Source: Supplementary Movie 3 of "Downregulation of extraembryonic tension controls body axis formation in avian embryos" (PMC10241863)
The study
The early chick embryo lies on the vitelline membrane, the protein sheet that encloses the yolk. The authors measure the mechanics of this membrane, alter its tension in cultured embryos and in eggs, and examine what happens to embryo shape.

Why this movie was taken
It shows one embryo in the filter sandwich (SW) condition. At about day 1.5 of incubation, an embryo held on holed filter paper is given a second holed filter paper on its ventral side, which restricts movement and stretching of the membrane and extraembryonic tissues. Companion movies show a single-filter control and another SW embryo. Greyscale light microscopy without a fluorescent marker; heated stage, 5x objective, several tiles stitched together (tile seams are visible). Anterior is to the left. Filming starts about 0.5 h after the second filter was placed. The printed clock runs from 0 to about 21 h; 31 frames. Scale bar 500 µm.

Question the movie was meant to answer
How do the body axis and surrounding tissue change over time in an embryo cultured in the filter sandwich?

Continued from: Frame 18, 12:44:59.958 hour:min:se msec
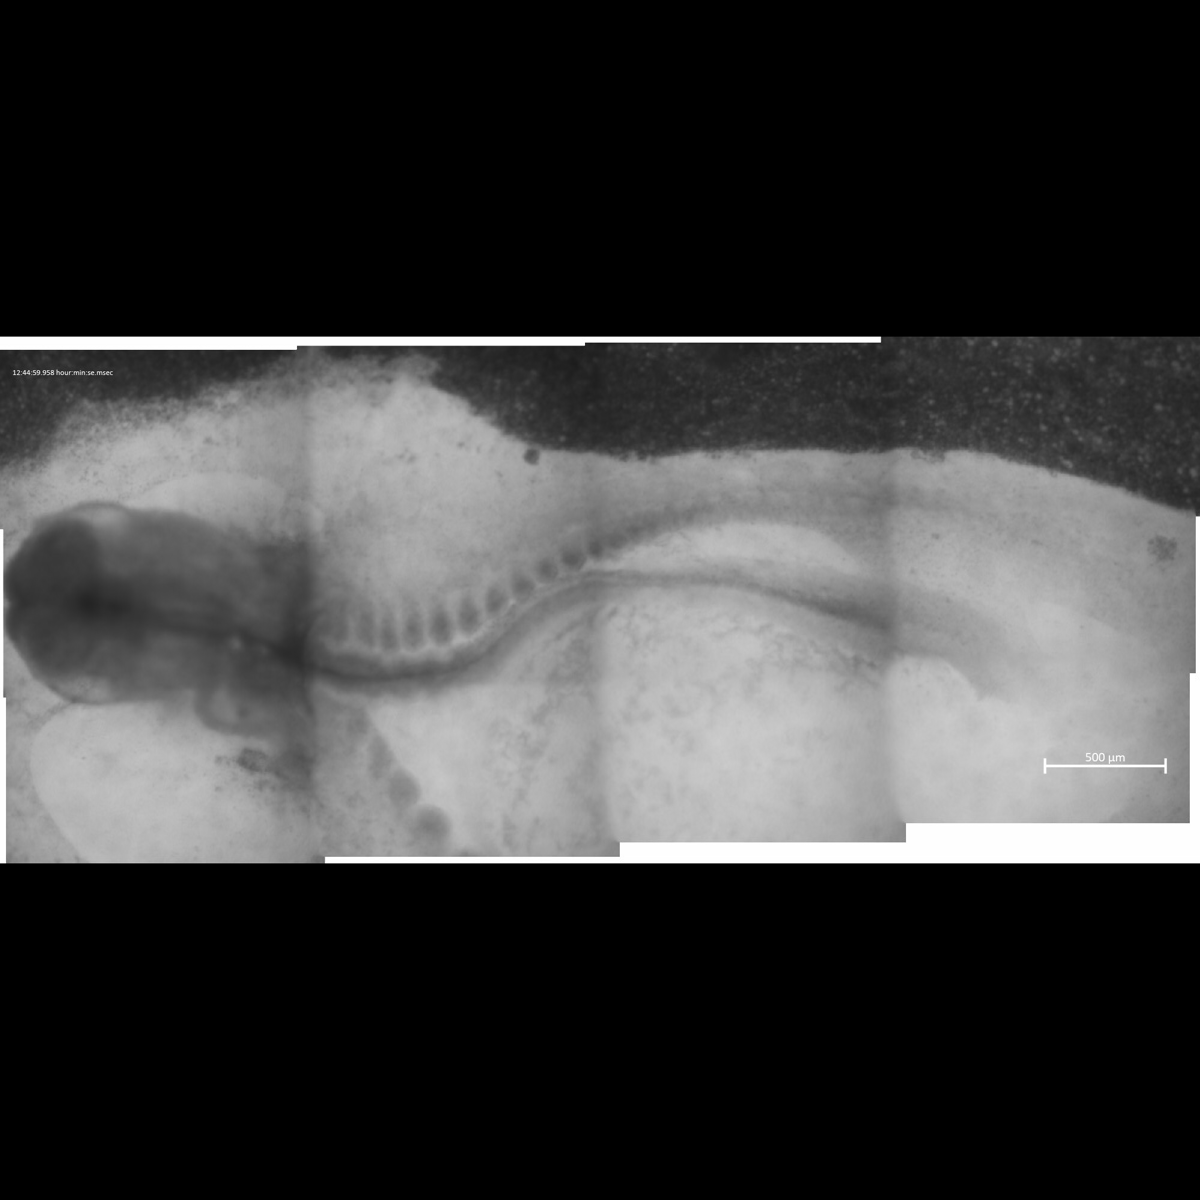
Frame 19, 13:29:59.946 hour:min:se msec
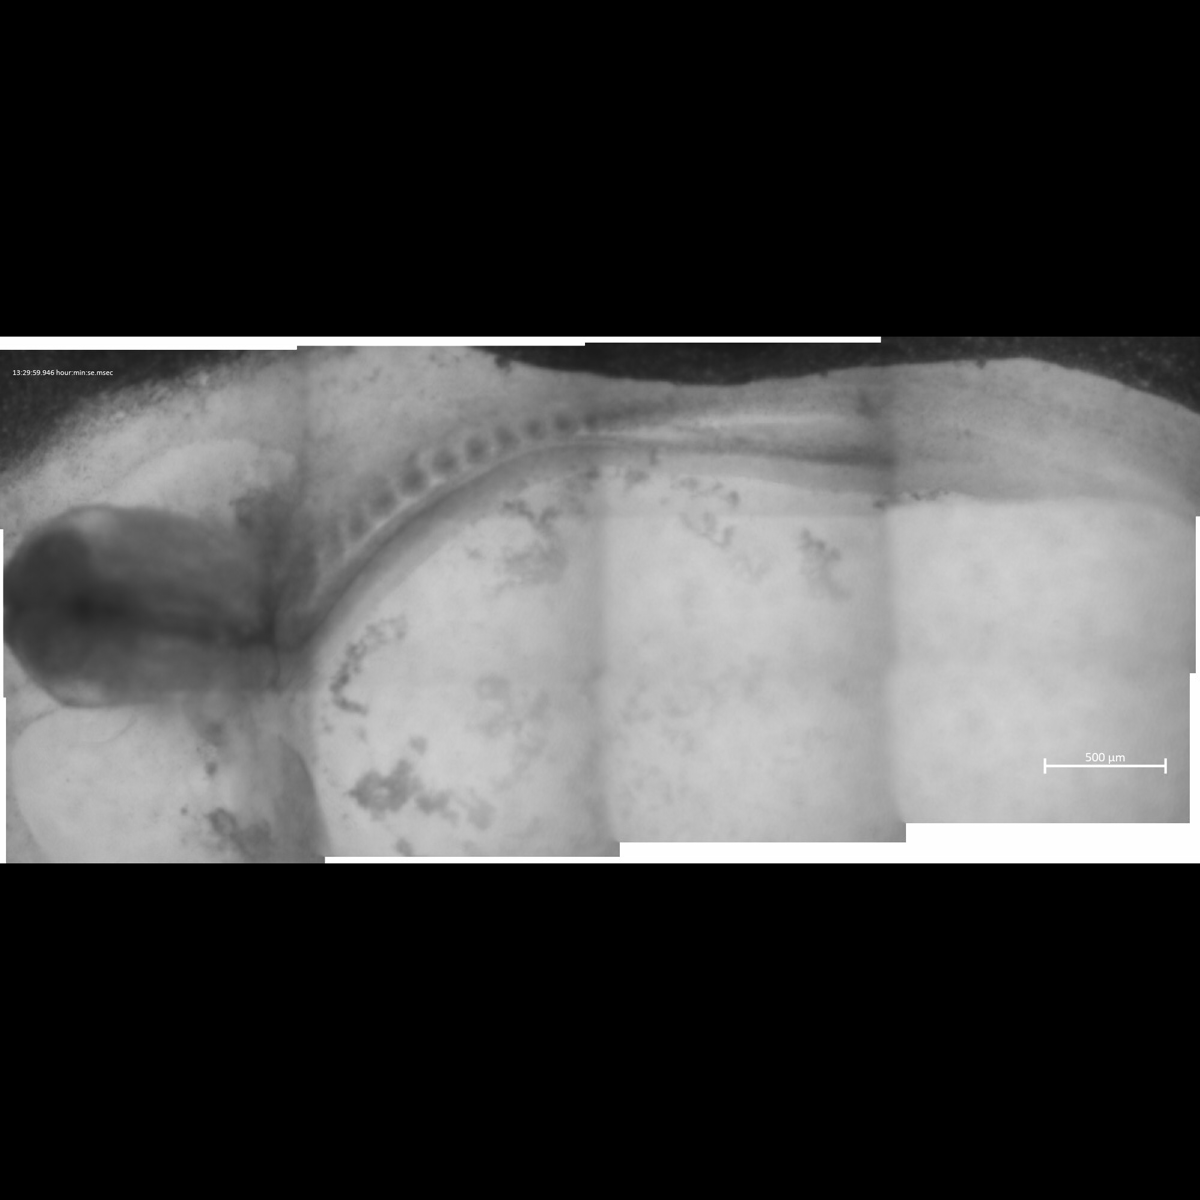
The intact flank is now reeling in the freed half of the body. The tear opposite the pinched flank has run tailward out of view, so nothing visible there opposes the pull: posterior neural tissue shifts another 500–650 µm toward the pinched flank, while the area opaca border recedes only about 250–310 µm. The tissue between them is therefore contracting as well as moving. The smaller gap on that side narrows to a slit, as expected if sideways tension had been holding it open.

The trunk straightens as its U-shaped bend is pulled out into a diagonal, leaving an angle at the head-trunk junction. Somites there spread from about 110 to 145 µm apart, so their crowding was largely reversible deformation. The tear's headward end rounds off near that junction without entering the head, which stays put. The fine mesh breaks into scattered clumps, probably remnants of a thin cell layer or matrix. The presumed heart pouch is no longer distinguishable, perhaps displaced or flattened.

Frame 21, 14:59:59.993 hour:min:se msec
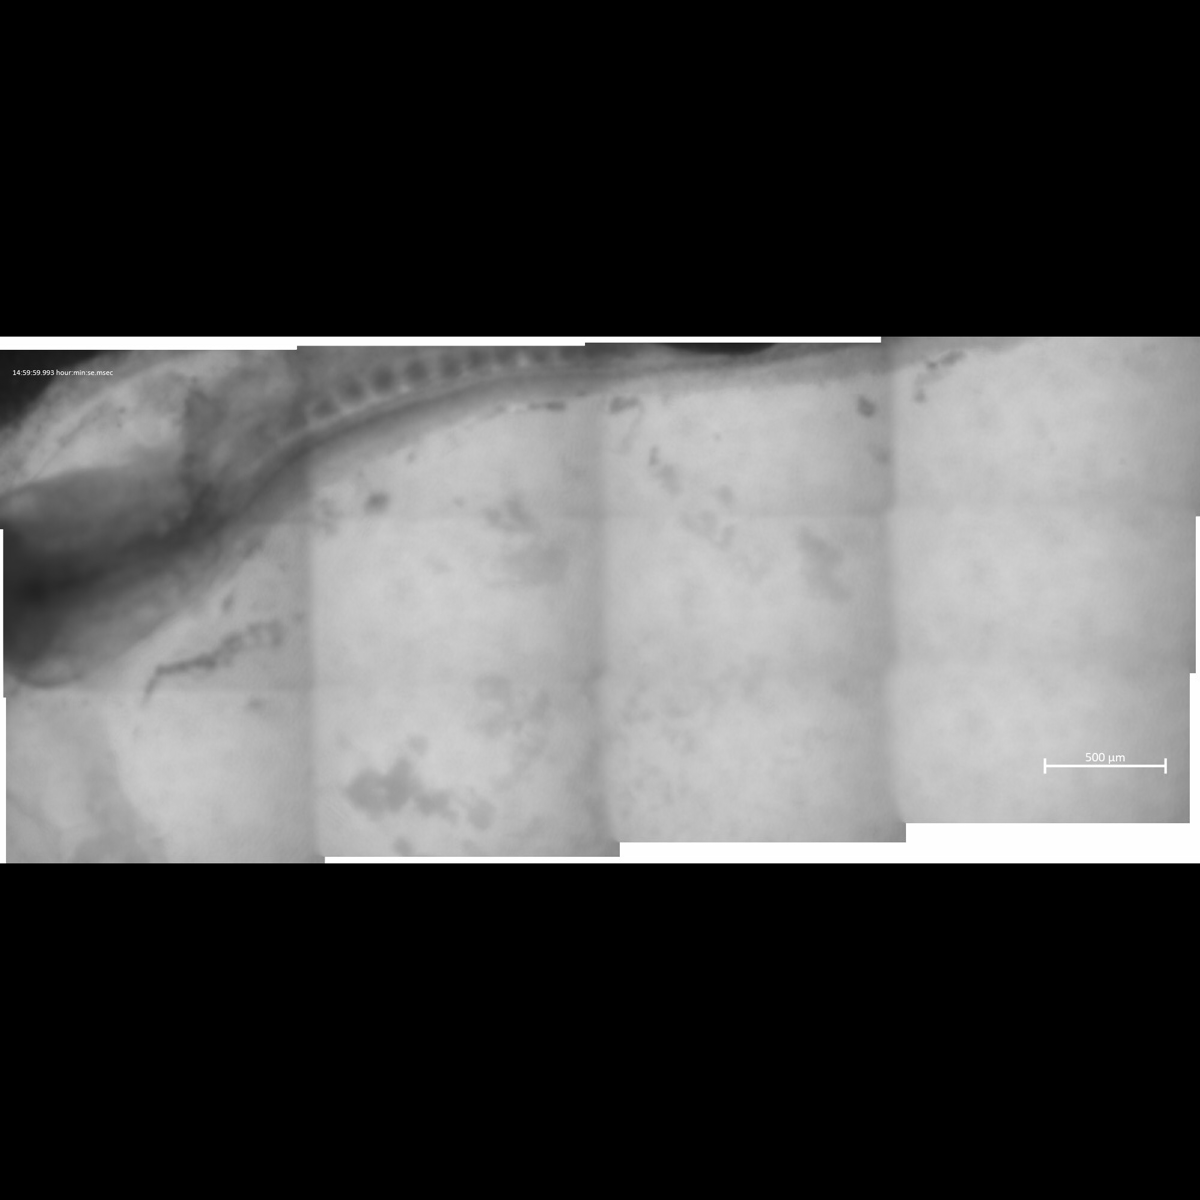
The head has lost its hold, and the axis swings almost straight. The tear now opens along the side of the head facing away from the pinched flank: extraembryonic tissue there withdraws roughly 700–900 µm headward, and the thin crease at the head-trunk junction disappears. That junction moves about 500 µm headward and toward the pinched flank, while the head tilts and slides forward, mostly in the last 45 minutes. The sharp angle becomes a shallow curve, so attachments on the torn side had probably been maintaining it.

Posterior tissue moves another 300–550 µm toward the intact flank, partly out of view, and the smaller gap is no longer visible. Somites remain discrete, still about 145 µm apart, so the row is being carried rather than stretched further. Several clumps in the gap barely move; if they adhere to the vitelline membrane, the embryo is sliding over it, pulled by tissue tension rather than carried by a moving membrane.

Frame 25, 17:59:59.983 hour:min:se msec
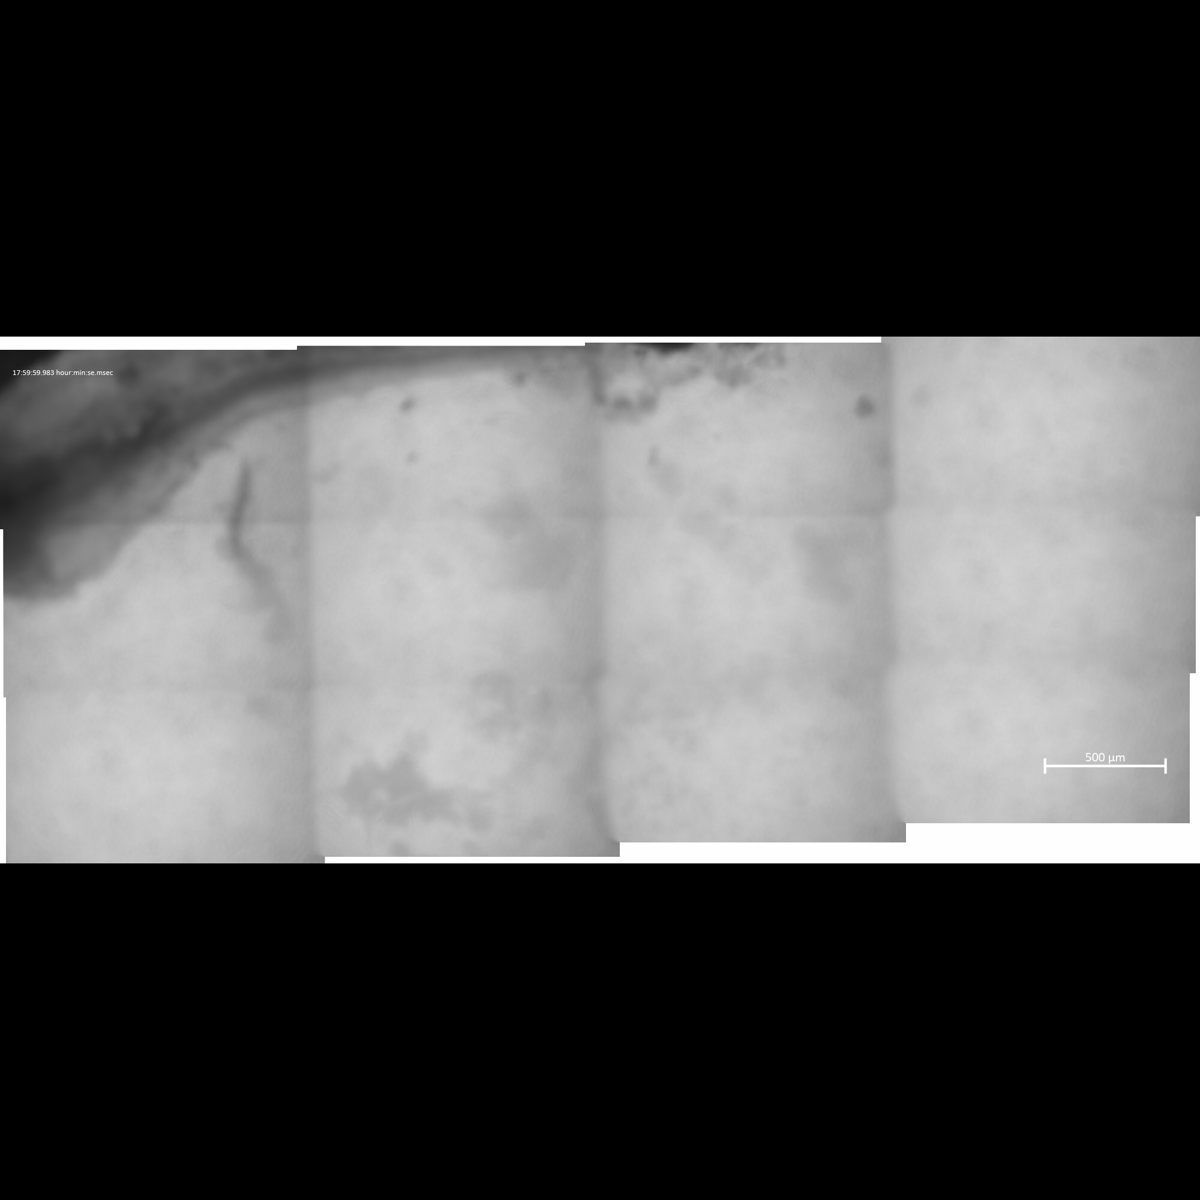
The embryo is still being drawn toward its intact flank, but slowly. Over three hours the trunk behind the head shifts about 200–250 µm, much less than the several hundred micrometres covered in 45 minutes just after the tear, so most stored tension has probably been spent. Somites slide headward and out of view, so segmentation can no longer be judged. The pale space between head and intact flank closes as tissue there becomes denser, consistent with contraction and folding.

Late in the interval the tissue flanking the head on the torn side withdraws to a blunt, rounded edge, probably a last attachment releasing. A strand in the gap arches and then straightens: its end near the embryo follows the body while its far end hardly moves. It may link the tissue to whatever lies beneath. Large clumps elsewhere in the gap stay put, so the embryo's movement is real rather than a drift of the whole view, but the clumps do not show whether the surface holding them is the vitelline membrane. In intact chick blastoderms only the edge cells grip that membrane (PMC9490332), so a torn embryo could slide over it. Ragged clumps collect along the posterior trailing edge, probably torn cells or matrix.

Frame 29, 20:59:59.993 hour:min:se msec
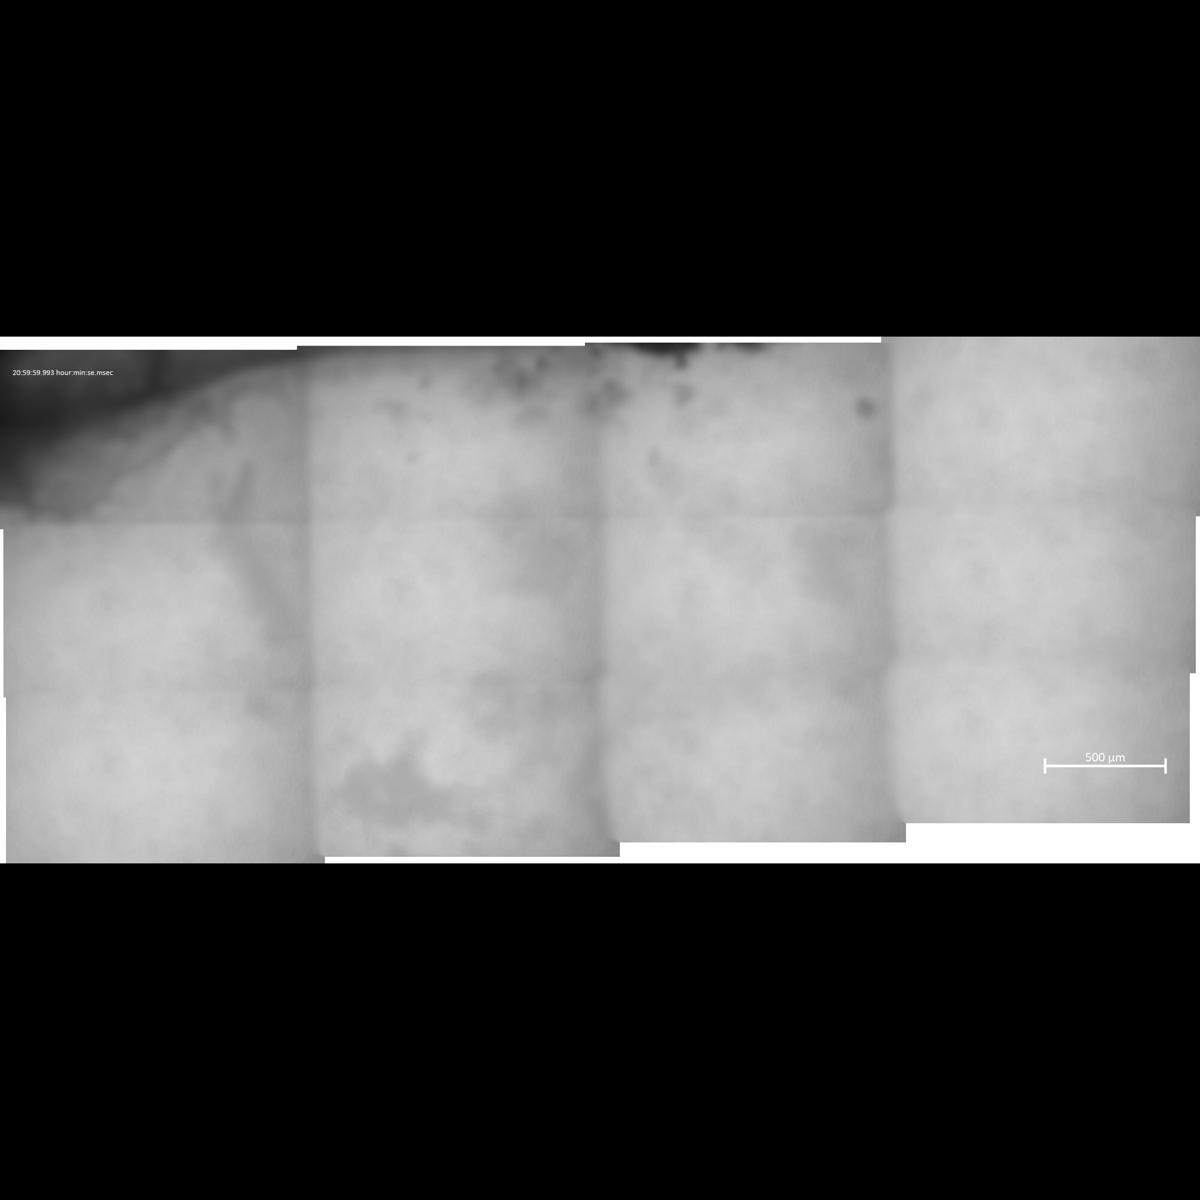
The embryo is finishing its collapse onto the intact flank, and the motion is running down. The blunt edge beside the head, apparently freed late in the last interval, withdraws about 160 µm in 45 minutes, then less in each later step, roughly 320 µm in all. This decay suits a released viscoelastic tissue spending its remaining tension, perhaps helped by active contraction. The trunk margin behind it moves only about 100 µm.

The thin fringe lags behind the dense body and looks wider, so it probably still drags on the surface beneath. The strand's near end no longer follows the body, suggesting that its link has broken or gone slack. The large clumps remain fixed, so the tissue is still moving relative to whatever holds them; that would be a still vitelline membrane only if they adhere to it. The ragged posterior edge breaks into separate clumps, some drifting headward, probably torn cells or matrix.

No somites or neural tube can be resolved, because the axis has left view and focus has softened, so continued development cannot be judged. In this embryo the early bowing ended in tearing and one-sided retraction; this movie alone cannot show that the second filter caused it.

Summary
The chick embryo builds its body from head to tail while the edge of its extraembryonic sheet grips and crawls over the vitelline membrane, which keeps the embryo under tension (PMC9490332). Axis shape therefore depends on growth, tissue cohesion and balanced pull. From 0 to 3 h the roughly six- to seven-somite embryo stayed straight, lengthened at both ends and added somites. By 6 h the axis bowed as headward travel slowed, although the tail end still extended; a swelling that is probably the heart began to bulge. By 9 h segmentation continued, but trunk and tail shifted sideways, older somites began to crowd and the tail stopped extending. Between 9 and 12 h the trunk shortened and kinked, somites crowded on both sides, and gaps opened beside the posterior neural tissue. At 12:45 the gap opposite the pinched flank became a long tear, and the remaining body recoiled toward the intact flank. By 13:30 the posterior bend had been pulled out, and by 15 h the head's hold had gone and the axis was nearly straight. Retraction then slowed to 21 h, as expected of tissue spending stored tension, possibly helped by active contraction. The axis finally left view.

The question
The movie answers this partly. In this sandwiched embryo, the axis changed from straight (0 h) to shallowly bowed (6 h), then strongly bent and shortened (12 h). Surrounding tissue first spread unevenly, then split from the neural tissue and collapsed to one side (12:45 to 21 h). The straightening at 15 h follows tearing, so it is not recovery of normal shape. The bowing fits lengthwise compression combined with uneven sideways pull, but no force was measured. The single-filter companion stayed intact for its 16 h film with little trunk bending. The other sandwiched embryo also stayed untorn, its trunk nearly straight, to about 25 h on its clock, although it was older when filmed. Rupture is therefore not an inevitable result of the second filter, and with one embryo of each kind the cause of this bend and tear remains open. Late axis elongation and segmentation cannot be judged, because the axis leaves view and focus softens.

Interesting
First, somites stay discrete while their row peels from the neural tube (12 to 12:45). The neural–somite interface may be the weak plane under sideways load. I am confident of the separation, less so of which layers tore; sections stained for fibronectin and laminin, plus graded stretching, would test it.

Second, crowded somites spread from about 110 to 145 µm apart soon after the tear (13:30), suggesting that compression was largely reversible. Before that, crowding on both sides of the neural tube (9 to 12 h) points to shortening and not bending alone. Confidence is moderate, since the bend and changing focus affect spacing; timed cuts with cell tracking could separate elastic recoil from growth.

Third, the embryo retracts past clumps that barely move (15 to 21 h), so tissue tension may slide it over a still membrane, which is plausible because normally only the edge cells attach. This holds only if the clumps adhere to the membrane rather than to the dish or optics. Beads bound to the membrane would show its motion, and blebbistatin would separate myosin-driven contraction from passive recoil.

